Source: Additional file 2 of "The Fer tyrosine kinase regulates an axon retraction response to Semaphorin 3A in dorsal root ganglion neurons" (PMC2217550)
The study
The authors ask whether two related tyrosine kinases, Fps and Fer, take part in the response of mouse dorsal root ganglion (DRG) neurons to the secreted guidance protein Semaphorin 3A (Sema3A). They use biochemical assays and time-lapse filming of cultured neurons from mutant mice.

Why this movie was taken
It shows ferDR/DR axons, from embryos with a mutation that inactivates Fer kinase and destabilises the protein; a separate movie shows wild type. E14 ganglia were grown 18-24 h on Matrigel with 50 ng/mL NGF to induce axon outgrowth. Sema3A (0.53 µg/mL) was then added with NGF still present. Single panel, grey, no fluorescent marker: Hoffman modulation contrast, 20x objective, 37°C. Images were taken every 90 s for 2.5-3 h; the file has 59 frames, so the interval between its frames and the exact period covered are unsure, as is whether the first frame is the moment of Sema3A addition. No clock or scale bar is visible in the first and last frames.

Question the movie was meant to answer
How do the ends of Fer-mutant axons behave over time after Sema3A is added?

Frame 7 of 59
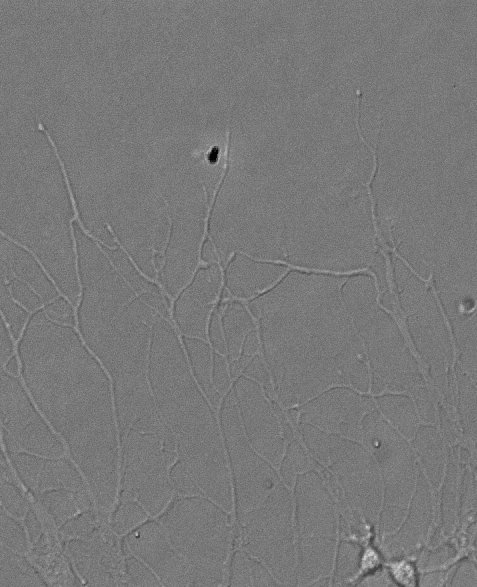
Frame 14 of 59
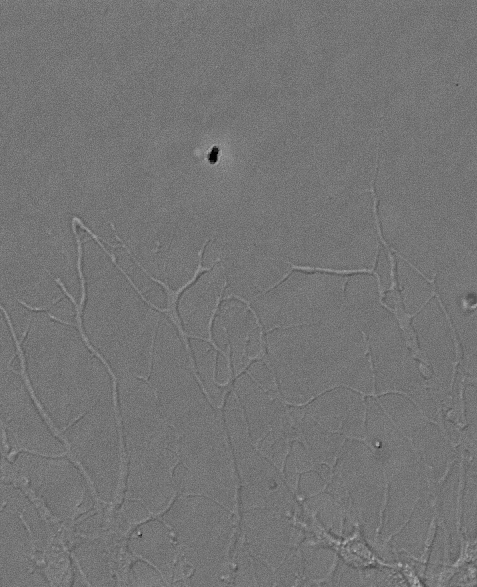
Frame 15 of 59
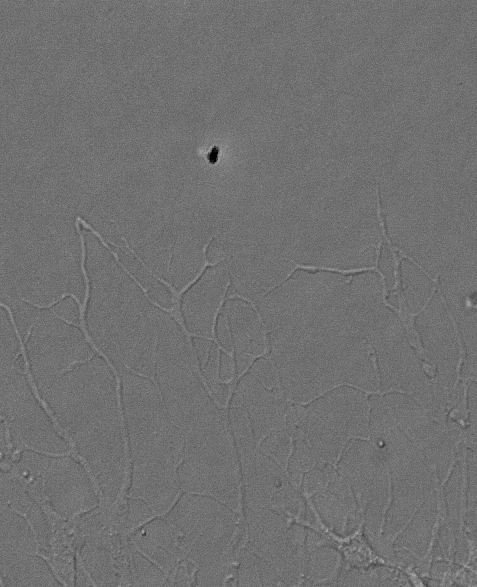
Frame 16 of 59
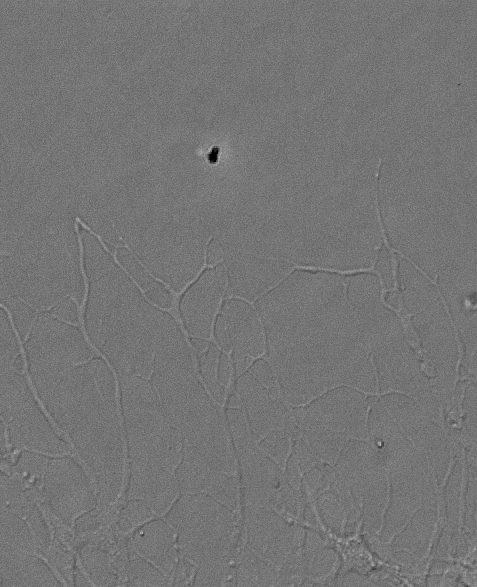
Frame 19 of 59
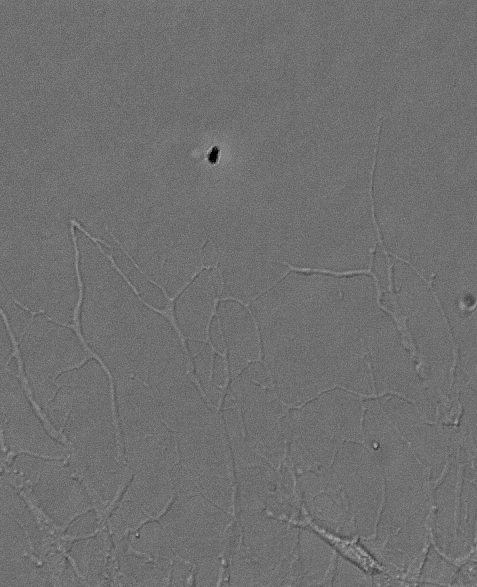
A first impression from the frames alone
Fer-mutant axons withdraw and then many regrow, so retraction does not become lasting arrest. Frames: the left, central and right leaders lose much of their reach by frame 15. The right arm then regrows in frames 16-33, the cross-bridge becomes a long leader by frame 49, and the left shafts make new arms in frames 46-56. The central leader does not recover, and some tips withdraw again at the end. Established: Sema3A normally drives growth-cone collapse through neuropilin-1/plexin-A and contractility, opposed by NGF. Inference: without Fer, starting retraction may be less affected than maintaining it. Ligand loss, desensitisation or normal NGF-driven fluctuation would look the same, and this is one field with unknown addition time.

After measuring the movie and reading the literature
Fer-mutant axons retract, then regrow: already published
After a repellent is added, 3 of 4 leading nerve-fibre arms lacking active Fer kinase in this movie pull back and then grow out again, which is real but is the published headline of its own paper.

What this movie cannot test comes first: there is one field per genotype, no vehicle-treated mutant, no fresh Sema3A late on and no rescue, so it shows behaviour and not cause.

Sema3A makes sensory growth cones collapse and axons withdraw, while NGF pushes them out. In this Fer-mutant field 3 of 4 leading arms shorten and then regrow. The right leader falls from about 140 to 56 px by frame 15 and reaches 206 late; the cross-bridge shrinks to 67 px and reaches about 300 after frame 51; the left shaft drops from 194 to about 50 px, rests for some thirty frames, then makes arms to about 120 px. The central leader is not seen to return. Stage and focus are steady. Restarts are staggered across arms.

A whole-field measure that does not choose branches agrees: distal trace falls from 677 to 126 px and recovers to 472, about 70% of the start, then slips in the last frames. In the wild-type field it declines to about 39%, with a small rise midway.

Several results cut against a simple story. One of 3 tracked wild-type arms also regrew before withdrawing. One long wild-type axon did not move until frame 44. The mutant field lost trace faster at first, whereas the paper's mutant mean retracts more slowly. Three of 4 against 0 of 3 is not significant.

The paper carries the population claim, and it is why this movie was published. Its Results say mutant axons retract more slowly for 80 minutes and then grow again in Sema3A, citing this file. Figure 6B shows this right leader and bridge, Figure 6A the wild-type pair, and Figure 7A plots 51 mutant against 47 wild-type axons, the mutant mean turning near 78 minutes. Regrowth is lost without NGF.

The reader's inference, that starting retraction is less affected than maintaining it, is only partly right. Late retraction fails and growth-cone collapse looks normal, but the paper finds early retraction slower too, and mutants stop retracting early after NGF removal without Sema3A. Fer may support retraction generally. Ligand decay alone is unlikely, since wild-type means keep falling.

Branch-level details that I did not find in the text read are descriptive: staggered restarts, a lost leader, a transient wild-type regrowth, and one bridge that extends while the shaft below it beads and seems to break, which a thin surviving fibre explains as well. The finding is real, already reported and quantified, and of low interest as a discovery.

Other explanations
1. General loss of retraction persistence, or stronger NGF drive, not specific to Sema3A: 0.4, overlapping with the best explanation. For: mutants stop retracting early after NGF removal alone. Against: baseline NGF outgrowth is the same in both genotypes.
2. Ligand loss or desensitisation alone: 0.1. Against: wild-type means keep falling to 180 min, and the long wild-type axon retracts after frame 44. It could act together with genotype.
3. Normal branch or field fluctuation: 0.1 as the whole cause of the published difference, but not excluded for this single field. For: 1 of 3 wild-type arms regrew transiently, restarts are staggered, and 3/4 against 0/3 is not significant. Against: the paper's 51 and 47 axons.
4. Drift, focus or splice artefact: below 0.02.
5. Handling at addition: 0.05. The Methods describe a 20 min mock-medium control, but it is not in this movie.

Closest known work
PMC2217550 (opened; the source paper, and the nearest): same movie, same retraction then regrowth, quantified with wild-type, no-NGF and Fps-mutant comparisons. What is left as new is descriptive only: staggered restarts in 3 arms, 1 arm that stays lost, and transient regrowth in 1 of 3 wild-type arms.
Its Discussion cites Tuttle and O'Leary, and Dontchev et al., for NGF protecting sensory growth cones from Sema3A collapse (those papers not opened).
PMC3682638 (Piper et al. 2005, seen as a citation): tried, not in the open collection, so a lead only for adaptation.
PMC4102519 (not opened; search listing only): R-type calcium channels in Sema3A collapse of mouse DRG growth cones; no Fer or regrowth in the listing.

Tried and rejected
Connected-component tip tracking was rejected: it jumped between fibres, lost faint roots, and my mask cut the bridge off; replaced by corridor kymographs with a blank corridor. The wild-type thin branch was rechecked by eye. Because arms were hand-chosen, a whole-field trace measure was added; it supports recovery but only to about 70% of the start, and shows faster initial loss in the mutant field. Fields differ in fibre density and calibre, so absolute lengths are not compared between movies. Drift, focus and repeats were rejected. Severing of the right shaft was inspected but not claimed. No pixel scale was found, so lengths stay in px.

